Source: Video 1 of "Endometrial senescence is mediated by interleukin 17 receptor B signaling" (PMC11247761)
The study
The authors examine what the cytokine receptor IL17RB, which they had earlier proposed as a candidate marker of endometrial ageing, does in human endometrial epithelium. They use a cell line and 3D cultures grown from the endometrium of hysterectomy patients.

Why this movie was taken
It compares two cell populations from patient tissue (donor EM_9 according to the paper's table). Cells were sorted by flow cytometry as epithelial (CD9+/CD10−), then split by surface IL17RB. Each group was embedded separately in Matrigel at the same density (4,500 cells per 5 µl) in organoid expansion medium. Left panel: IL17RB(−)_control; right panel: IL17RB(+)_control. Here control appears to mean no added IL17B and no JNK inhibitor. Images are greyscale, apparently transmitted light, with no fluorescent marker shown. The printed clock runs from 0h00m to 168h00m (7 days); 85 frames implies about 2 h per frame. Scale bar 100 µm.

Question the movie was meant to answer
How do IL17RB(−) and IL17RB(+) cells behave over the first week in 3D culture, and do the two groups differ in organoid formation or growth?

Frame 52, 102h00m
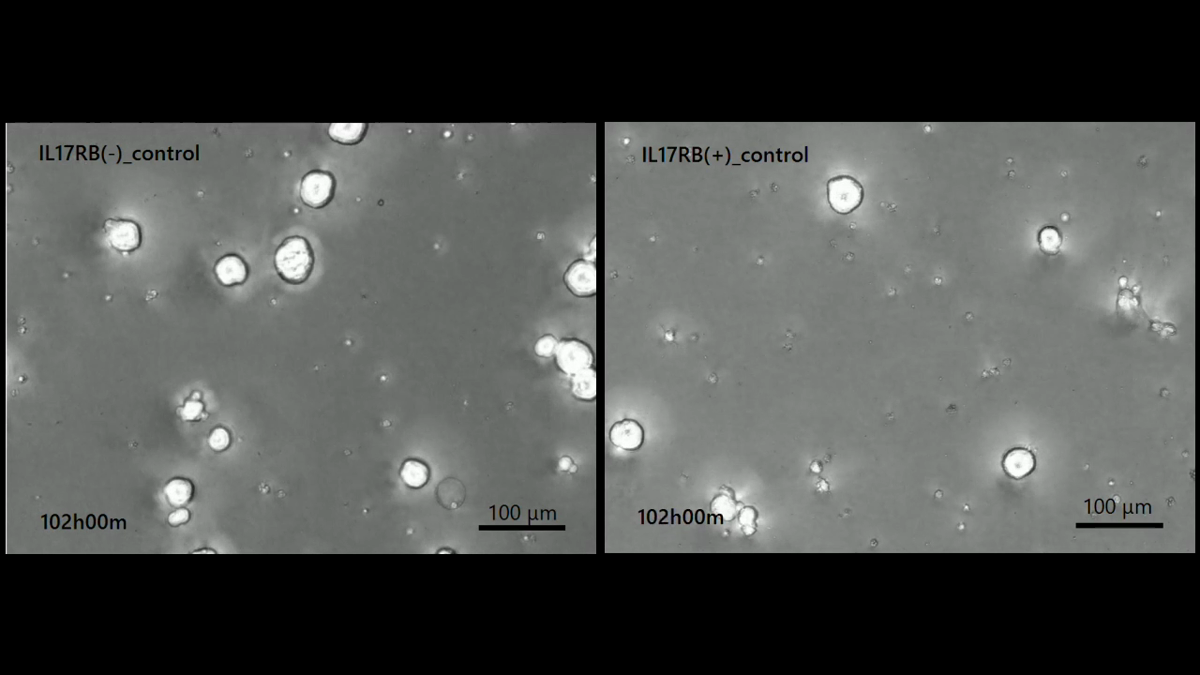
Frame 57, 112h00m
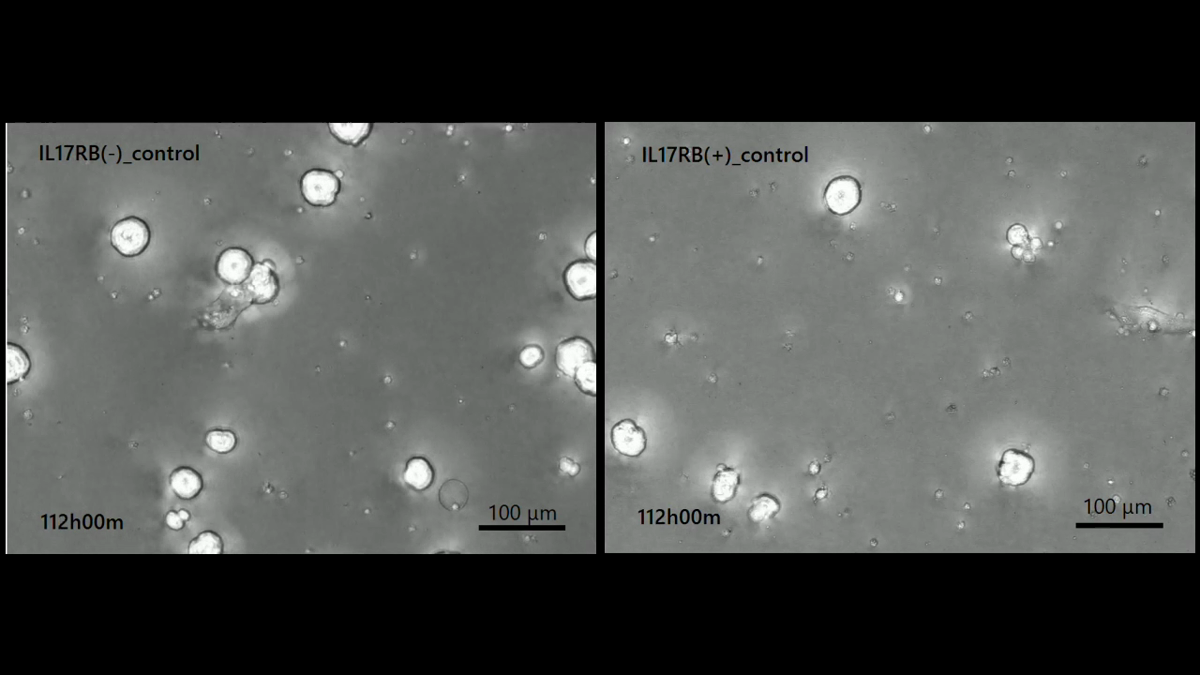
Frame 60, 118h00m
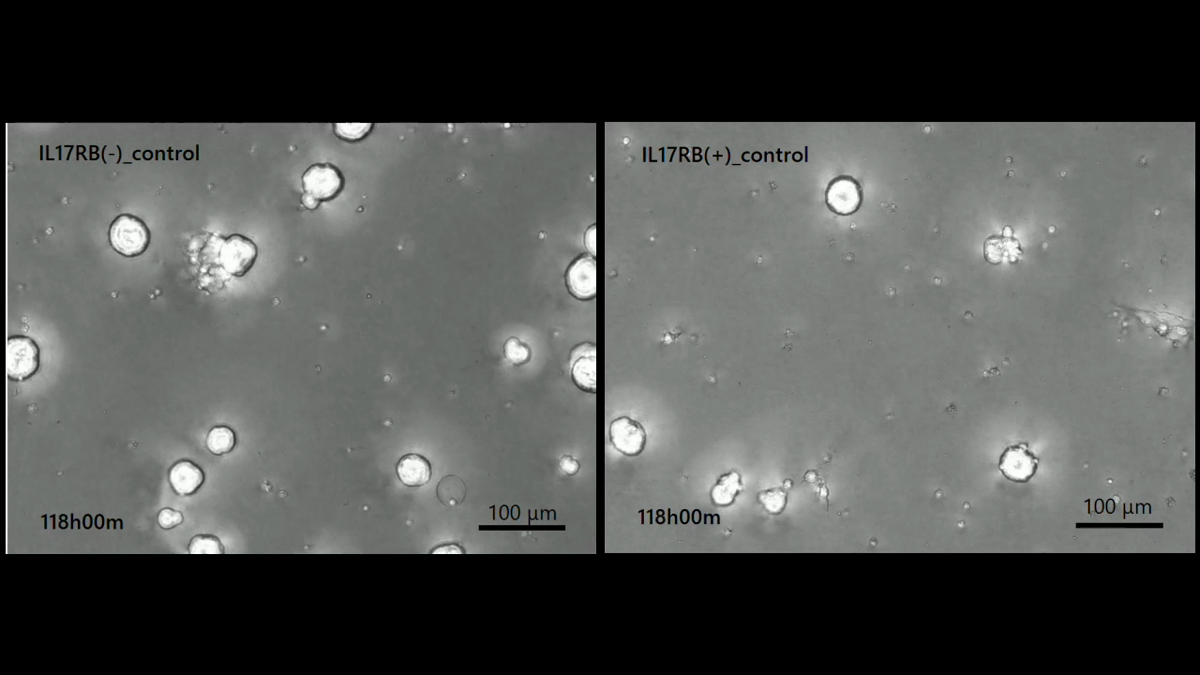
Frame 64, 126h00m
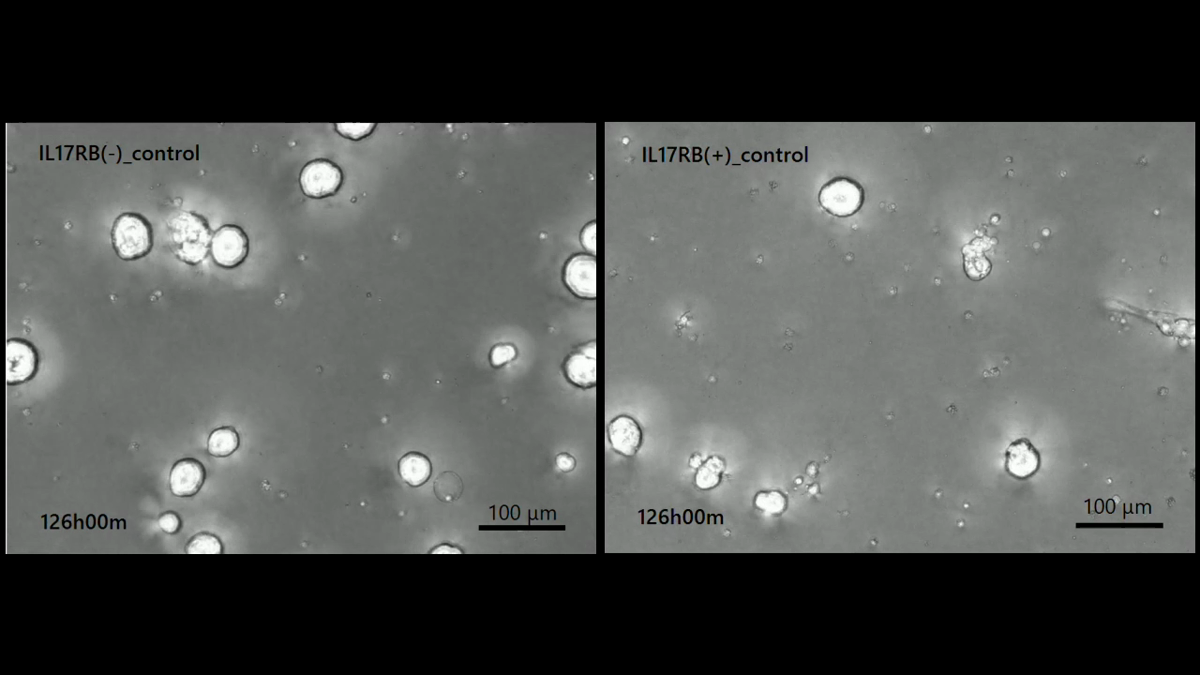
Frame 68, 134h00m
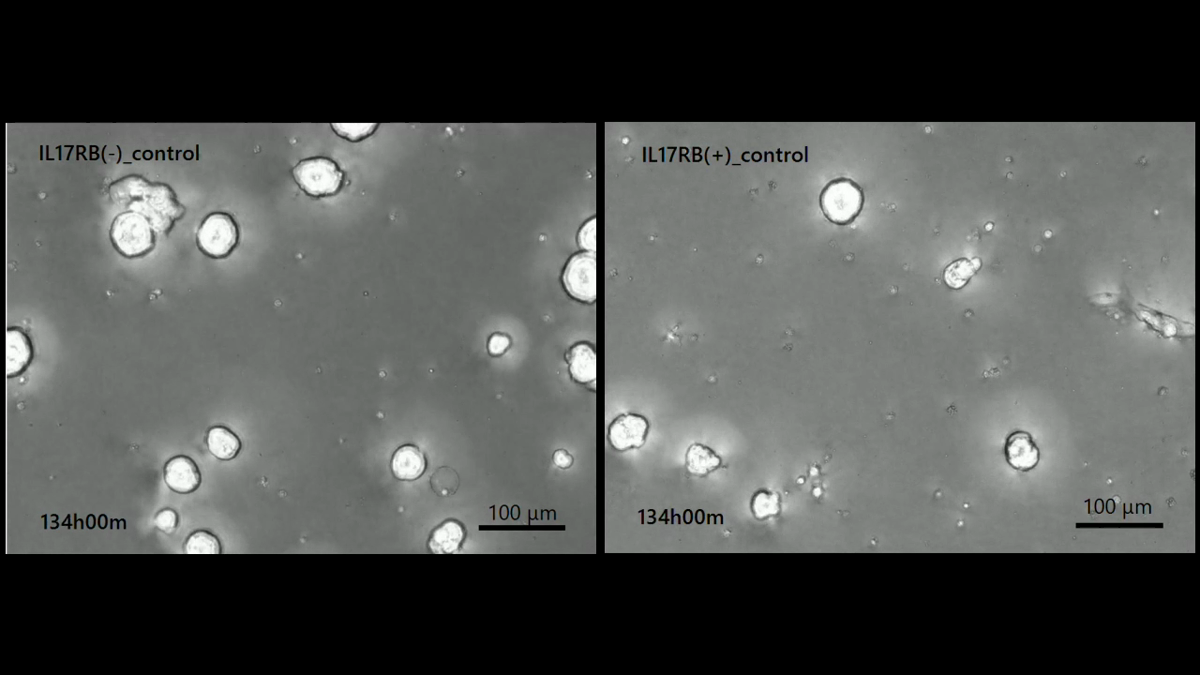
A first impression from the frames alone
Two loosened colonies appear to merge while an intact sphere in contact with both stays separate. Seen: the largest colony opens at 108–112 h, the travelling cluster arrives at 112 h, one granular mass results and regathers by 126 h, and the smooth neighbour keeps its outline throughout. Inference: merging may need both partners to have open junctions or exposed lateral surfaces, while a closed basal shell or basement membrane blocks it. Any such merged colony would be polyclonal, which matters for colony counts. Overlap in depth could hide what really happened to each partner.

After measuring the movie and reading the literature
Loose cell clusters seem to join; spheres don't
In gel cultures of one patient's womb-lining cells, two of three collisions between loosened cell clusters looked like a lasting merger, while none of six contacts between a loose cluster and a smooth sphere clearly did, but the movie cannot show whether the cells really mixed or why.

What cannot be settled comes first. Nothing is labelled or stained, there is one focal plane and 2 h sampling, and all movies come from one donor. Whether the two colonies' cells mixed, and whether a basement membrane or closed junctions keep spheres apart, is untested.

What is seen is real. In the IL17RB(-) control the largest colony becomes lobed and touches a smooth neighbour at 108-110 h; a travelling cluster arrives at 112 h, continuous with it; one granular mass follows and draws together by about 126-128 h. The sphere between them survives: its sharp rim falls to 79% of the perimeter during overlap and returns to 97-100% (a circle fit with hand-set starts). It grew 1.55-fold against 1.36-1.41-fold for other spheres, so it did not take in the large colony. The mass then slides along a second smooth sphere for about 12 h and leaves it too, which the first reader did not include.

The mass's area fits the sum of both colonies, but also growth of one alone, so area is no proof. Its movement as a unit for over 20 h favours a merger.

Across the IL17RB(-) panels, loose-loose collisions looked merged in 2 of 3 cases; the third parted. Without the event that prompted the idea it is 1 of 2, and that one is in the SP600125 panel. Loose-smooth contacts gave 0 of 6 clear mergers, one ambiguous in the last frame. Smooth-smooth groups gave 0 of 4 clear mergers, with caveats: one is cut by the field edge and at times looks like one outline, one overlaps in depth, one partner turns lobed, and one interface is thinning at the end. The loose-loose versus loose-smooth difference is p = 0.08, or 0.23 if the ambiguous case is a merger, calculated by hand. Scoring was unblinded and not exhaustive. This is a lead, not a rule. IL17RB(+) panels gave no comparable collision where viewed closely.

The nearest paper opened, on chicken intestinal organoids, already reports moving, less spherical bodies that collide and fuse, with 10 uM Y-27632 preventing fusion. The present medium lists that inhibitor at that dose, an unexpected contrast, though tissue and species differ. Closed cholangiocarcinoma cysts do fuse while another touching pair does not, which counts against a general barrier.

In the source paper, the passages read and Figs 5-6 do not report merging. What is left as new is an endometrial instance, and an unproven dependence on the state of both partners.

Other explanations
1) A and B stacked but unmixed, or B out of focus: about 25%. For: one plane, saturated interiors, M's area also fits A alone. Against: M moves, stretches and detaches as a unit for over 20 h with no second cluster emerging.
2) Temporary association that would part later: about 20%, overlapping with 1. For: SP600125 clusters in contact did part; M leaves the field. Against: M still one mass near 148 h.
3) Chance, contact time or motility rather than surface state: about 45%. For: few events, p = 0.08-0.23, M touched C and D only about 20 h and 12 h, and loose clusters are also the moving ones. Against: smooth groups stay distinct for about 26-62 h.
4) M passed C and D at another depth without real contact: about 20%. For: M overlaps C in projection at f58-60. Against: necks of contact in one plane at f62-66.
5) C absorbed part of A: about 5%. For: C grew slightly more than neighbours (x1.55 v x1.36-1.41). Against: the excess is small beside A.

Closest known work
Nearest, opened: PMC6514079, chicken embryo intestinal organoids in Matrigel. About 10% migrate at 10-20 um/h, static ones are more spherical, colliding organoids fuse, and 10 uM Y-27632 prevented fusion. Same: moving irregular bodies collide and fuse, affecting counts and size. Differs: species, tissue fragments with mesenchyme rather than sorted cells, and here apparent merging occurs with Y-27632 listed in the medium.
Opened: PMC7903752, pancreas and cholangiocarcinoma organoids. Fusion is frequent between closed monolayers, which open a joint lumen; another touching pair does not fuse. This counts against any general rule that intact spheres cannot merge.
Abstracts only: PMC12238380 (lumen fusion), PMC8097322 (airway organoid fusion, faster without matrix). Sebrell 2018 (gastric spheroids rupture, rotate, fuse) is known only through PMC6514079; not found in search. No endometrial fusion time-lapse found.
Left as new: apparent coalescence in human endometrial colonies from sorted cells (2 events), and a possible, unproven dependence on both partners' state.

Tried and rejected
- Splice or repeated frames: none found.
- Area as proof of merger: failed, A growing alone gives a similar area and A's mask is unstable.
- C absorbing A: rejected.
- Early fusion at the main right edge: not a clear merger.
- IL17B lower-left pair with a lucent bubble: cannot be scored, left out of the counts.
- IL17RB(+) as control: no comparable collision in 2 of 4 panels viewed closely; receptor dependence untestable.
- Scale-bar measurement failed twice.
- Not run: blinded or exhaustive contact census; the call budget is spent.

